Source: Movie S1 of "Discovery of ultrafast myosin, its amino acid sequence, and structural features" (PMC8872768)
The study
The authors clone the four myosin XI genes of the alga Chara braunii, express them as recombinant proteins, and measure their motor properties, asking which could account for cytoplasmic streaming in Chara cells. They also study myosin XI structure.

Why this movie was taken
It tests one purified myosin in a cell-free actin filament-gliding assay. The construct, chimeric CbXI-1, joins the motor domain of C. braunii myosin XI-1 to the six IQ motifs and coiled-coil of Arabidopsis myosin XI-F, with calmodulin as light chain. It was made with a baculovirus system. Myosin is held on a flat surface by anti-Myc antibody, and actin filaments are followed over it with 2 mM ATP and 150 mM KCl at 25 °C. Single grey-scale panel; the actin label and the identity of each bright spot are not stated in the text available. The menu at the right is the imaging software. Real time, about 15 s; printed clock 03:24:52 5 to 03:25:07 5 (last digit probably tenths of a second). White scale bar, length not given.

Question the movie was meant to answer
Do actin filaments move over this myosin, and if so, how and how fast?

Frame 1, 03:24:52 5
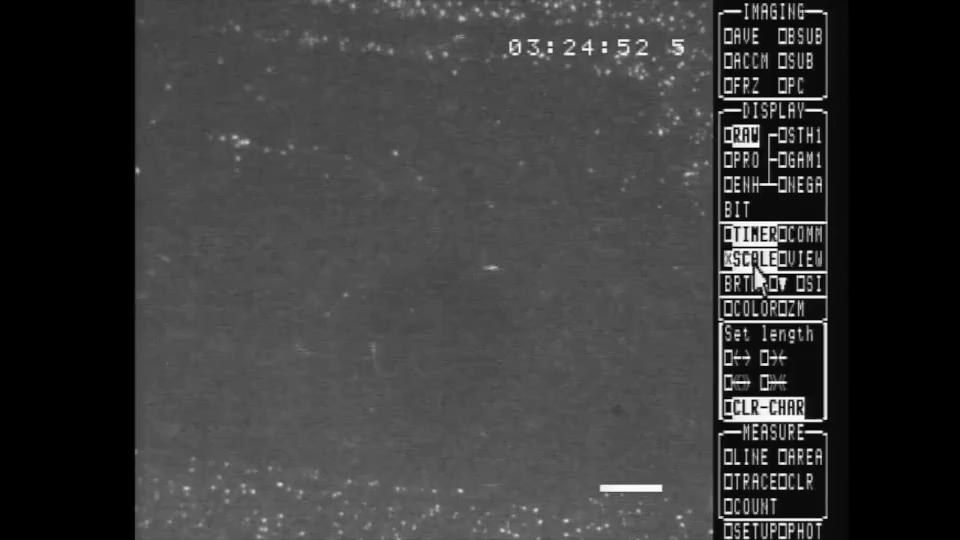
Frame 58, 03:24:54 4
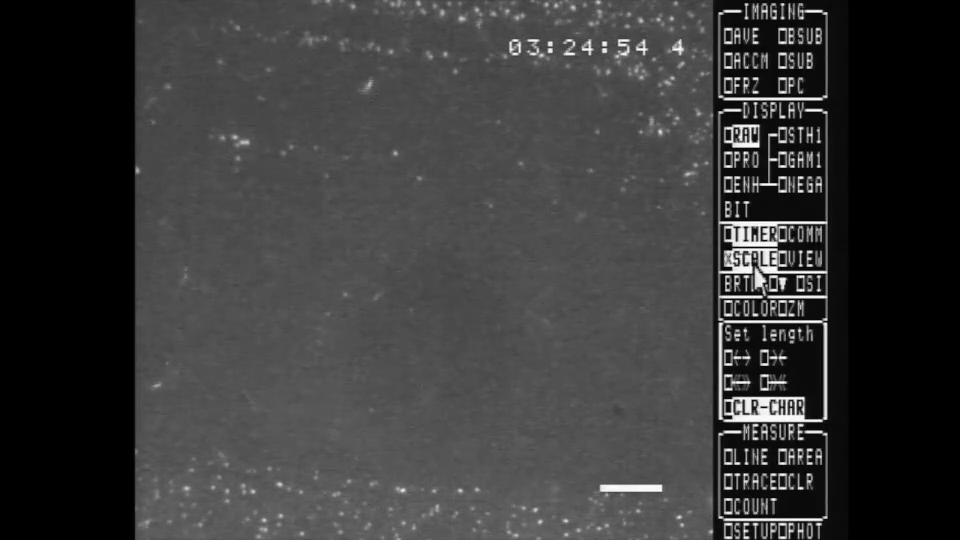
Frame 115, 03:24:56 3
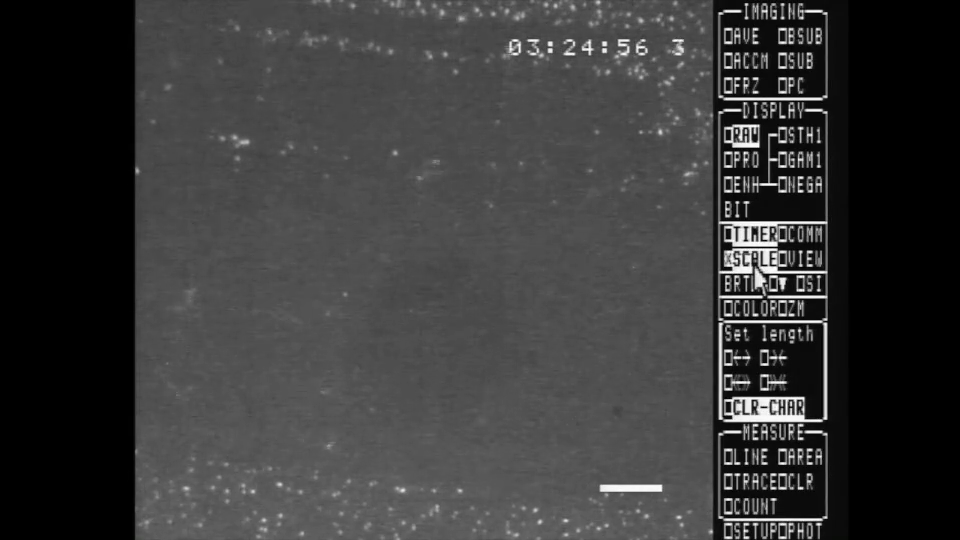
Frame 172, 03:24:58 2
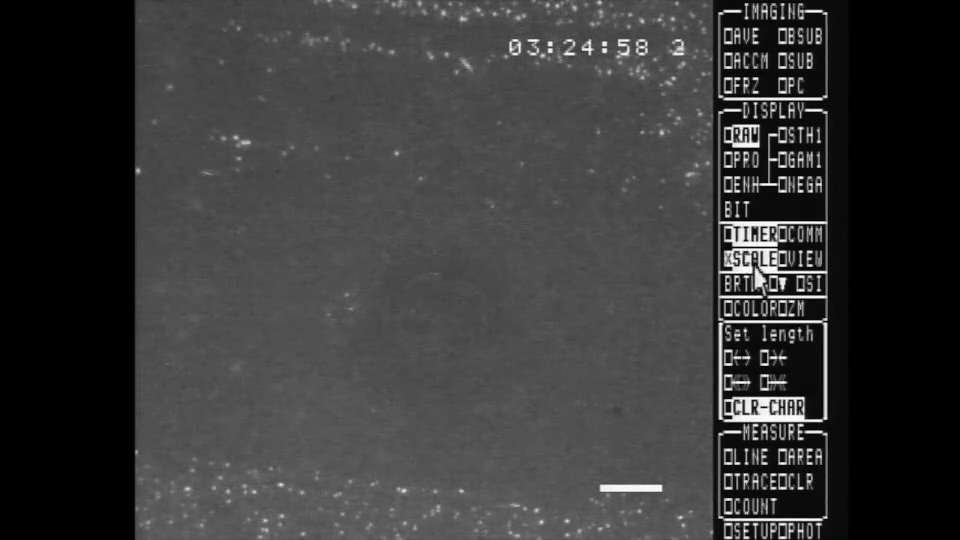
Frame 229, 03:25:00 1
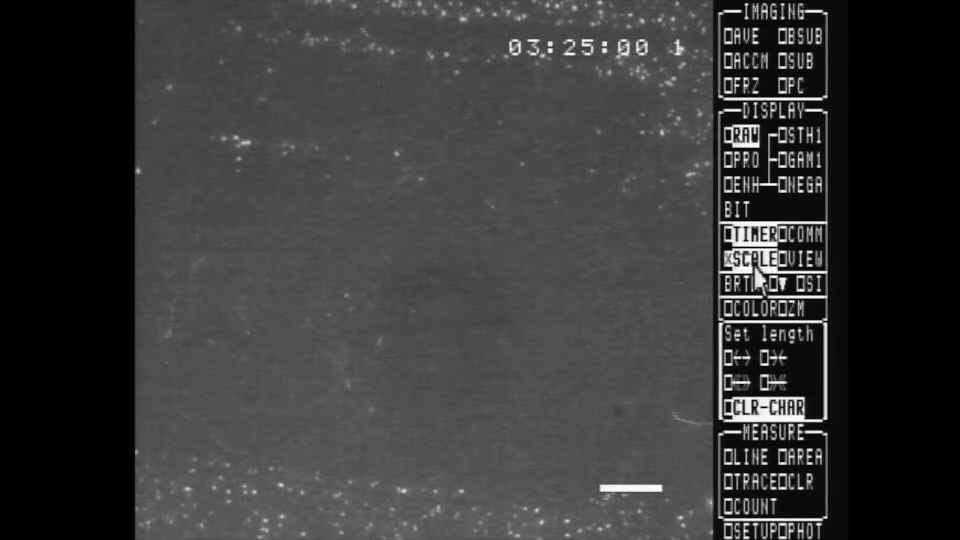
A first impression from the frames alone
CbXI-1 probably pushes actin slightly sideways, giving a weak clockwise bias. Seen: my notes score 44 of 53 curved stretches as clockwise, on all headings, and one filament makes more than four clockwise circuits in nearly 7 s. At about four bar lengths per second this implies a mean path radius of roughly one bar length or less. Counter-clockwise hooks also occur (frames 347-355 and 394-400), so the bias is not absolute. Known from the literature cited in the notes: the related Chara corallina XI motor domain drives actin clockwise, and C. braunii XI-3 does so much less. Inference: the handedness belongs to the CbXI-1 motor domain rather than to native Chara neck or tail, because here the neck and coiled-coil come from Arabidopsis. The 53 stretches are not independent and the viewing side is unknown.

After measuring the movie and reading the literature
Ultrafast Chara myosin steers actin mostly clockwise
In this one movie of the fastest known myosin, 59 of 69 tracked stretches of actin movement veered clockwise on screen, a behaviour already published for a related Chara myosin but not found in print for this one.

What cannot be settled comes first. This is one 15 s recording of one chimeric myosin, with no other motor, no neck swap and an unknown viewing side, so the movie can show that filaments turn with one hand but not which part of the motor makes them do so. The still printed for Movie S1 in the supplement is from a different recording, so the construct rests on the file's label.

Within that limit, actin filaments veer clockwise on screen. In automatic tracking, 59 of 69 tracks turned clockwise, as did 18 of 18 tracks of at least 150 px and 25 of 26 stitched paths above 100 px. Mean curvature is 0.58 deg/px. The tracker has no hand of its own: the mirrored movie gave the mirror answer, and unbiased simulated filaments gave nearly zero. The bias holds in all eight heading directions and the stage does not drift, which argues against flow.

The number of different filaments is the weak point. At most 8 tracks of at least 75 px can be proved distinct, and 7 of them turned clockwise, not significant alone. However, 10 of 10 consecutive 1.5 s blocks were clockwise overall, and removing the ten strongest tracks leaves 0.42 deg/px. The second half of the movie alone is borderline, and the right half turns more than the left. Over one bar length a filament turns 38 +/- 44 degrees, so counter-clockwise hooks are expected.

Two details of the first reading fail. The mean radius is about 1.6 bar lengths, not one or less, and four circuits by one filament could not be verified; the best unbroken track makes 1.4 turns in 2.4 s.

The source paper uses the movie only for speed, and no figure opened shows a path. The nearest paper, from the same laboratory, reports clockwise, tip-steered motion for C. corallina XI (18 deg/um), a weak effect for C. braunii XI-3 (3.1) and almost none for skeletal myosin. What is left as new is XI-1. At the published 60 um/s it curves about 2.3 deg/um: weak per distance, but about 130-140 degrees per second.

An off-axis stroke steering the tip is the best explanation, by analogy. That the hand lies in the motor domain is untested. The movie shows only that native Chara neck and tail are not required. Deciding test: XI-1 and XI-F heads on the same neck, at matched density, from a stated side.

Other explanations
1. Few independent filaments plus chance (about 4%). For: strict independence leaves 7 of 8. Against: 10 of 10 time blocks, 25 of 26 long stitched paths, within-path persistence.
2. Flow, drift or a chamber swirl (about 2%). Against: 8 of 8 headings, small mean velocity, no drift. For: right half turns more than left.
3. Tracking or image artefact (about 1%). Against: mirror and synthetic tests; turns visible in raw frames.
4. Actin or surface alone, so any motor would do it (about 8%). For: no other motor in this chamber. Against: skeletal II 0.47 +/- 8.8 deg/um in the same laboratory's standard assay.
5. Arabidopsis XI-F neck or antibody attachment sets the hand (about 15-20% as a contributing cause, overlapping with the best explanation). For: untested here. Against: CcXI motor domain lacks that neck and also turns CW.
6. Mirror-reversed recording: would rename the hand, not remove it; not excluded.
7. Wrong recording. The still printed for Movie S1 in the supplement has clock 02:55:29 12 and a different field, so it is not from the file analysed (03:24:52-03:25:07). A second recording of the same assay is likely, but the file's construct rests on its label and on speed: 61 um/s if the bar is 15 um, a bar length I did not find stated.

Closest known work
Nearest: PMC12867714 (opened; same laboratory, 2026). Same: Chara myosin XI drives CW, tip-led curved paths: CcXI motor domain 18 +/- 6.3 deg/um, CbXI-3 motor domain 3.1 +/- 8.7, skeletal II 0.47 +/- 8.8. Left as new: the paralogue CbXI-1, as a two-headed chimera with a neck, at about ten times the speed; my name search there found CbXI-3 but no CbXI-1. Its supplement was not available to me.
PMC10374968 (opened at passages). Same: Drosophila myo1D turns gliding actin with one hand and the motor domain sets organ chirality. Differs: class I; called counter-clockwise there and CW from the objective side in PMC12867714, so viewing side matters.
PMC10646037 (abstract only): Drosophila myosin IC rotates gliding actin about its axis; class I, membrane-bound.
Pyrpassopoulos 2012, Myo1c (seen only as a citation).

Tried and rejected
Flow or drift. Tracker bias. Dependence on speed, brightness or apparent length: correlations -0.01, -0.12, -0.01. One filament with more than four circuits: not found; some stitched links turn 97-127 deg across a one-frame gap and are doubtful, so the 352 deg chain is not reliable. Strict independence: leaves 7 of 8 at >=75 px, which alone is not significant. Absolute curvature from the scale bar: length not found, so only a speed-based calibration is given. First tracker run failed on a library attribute.

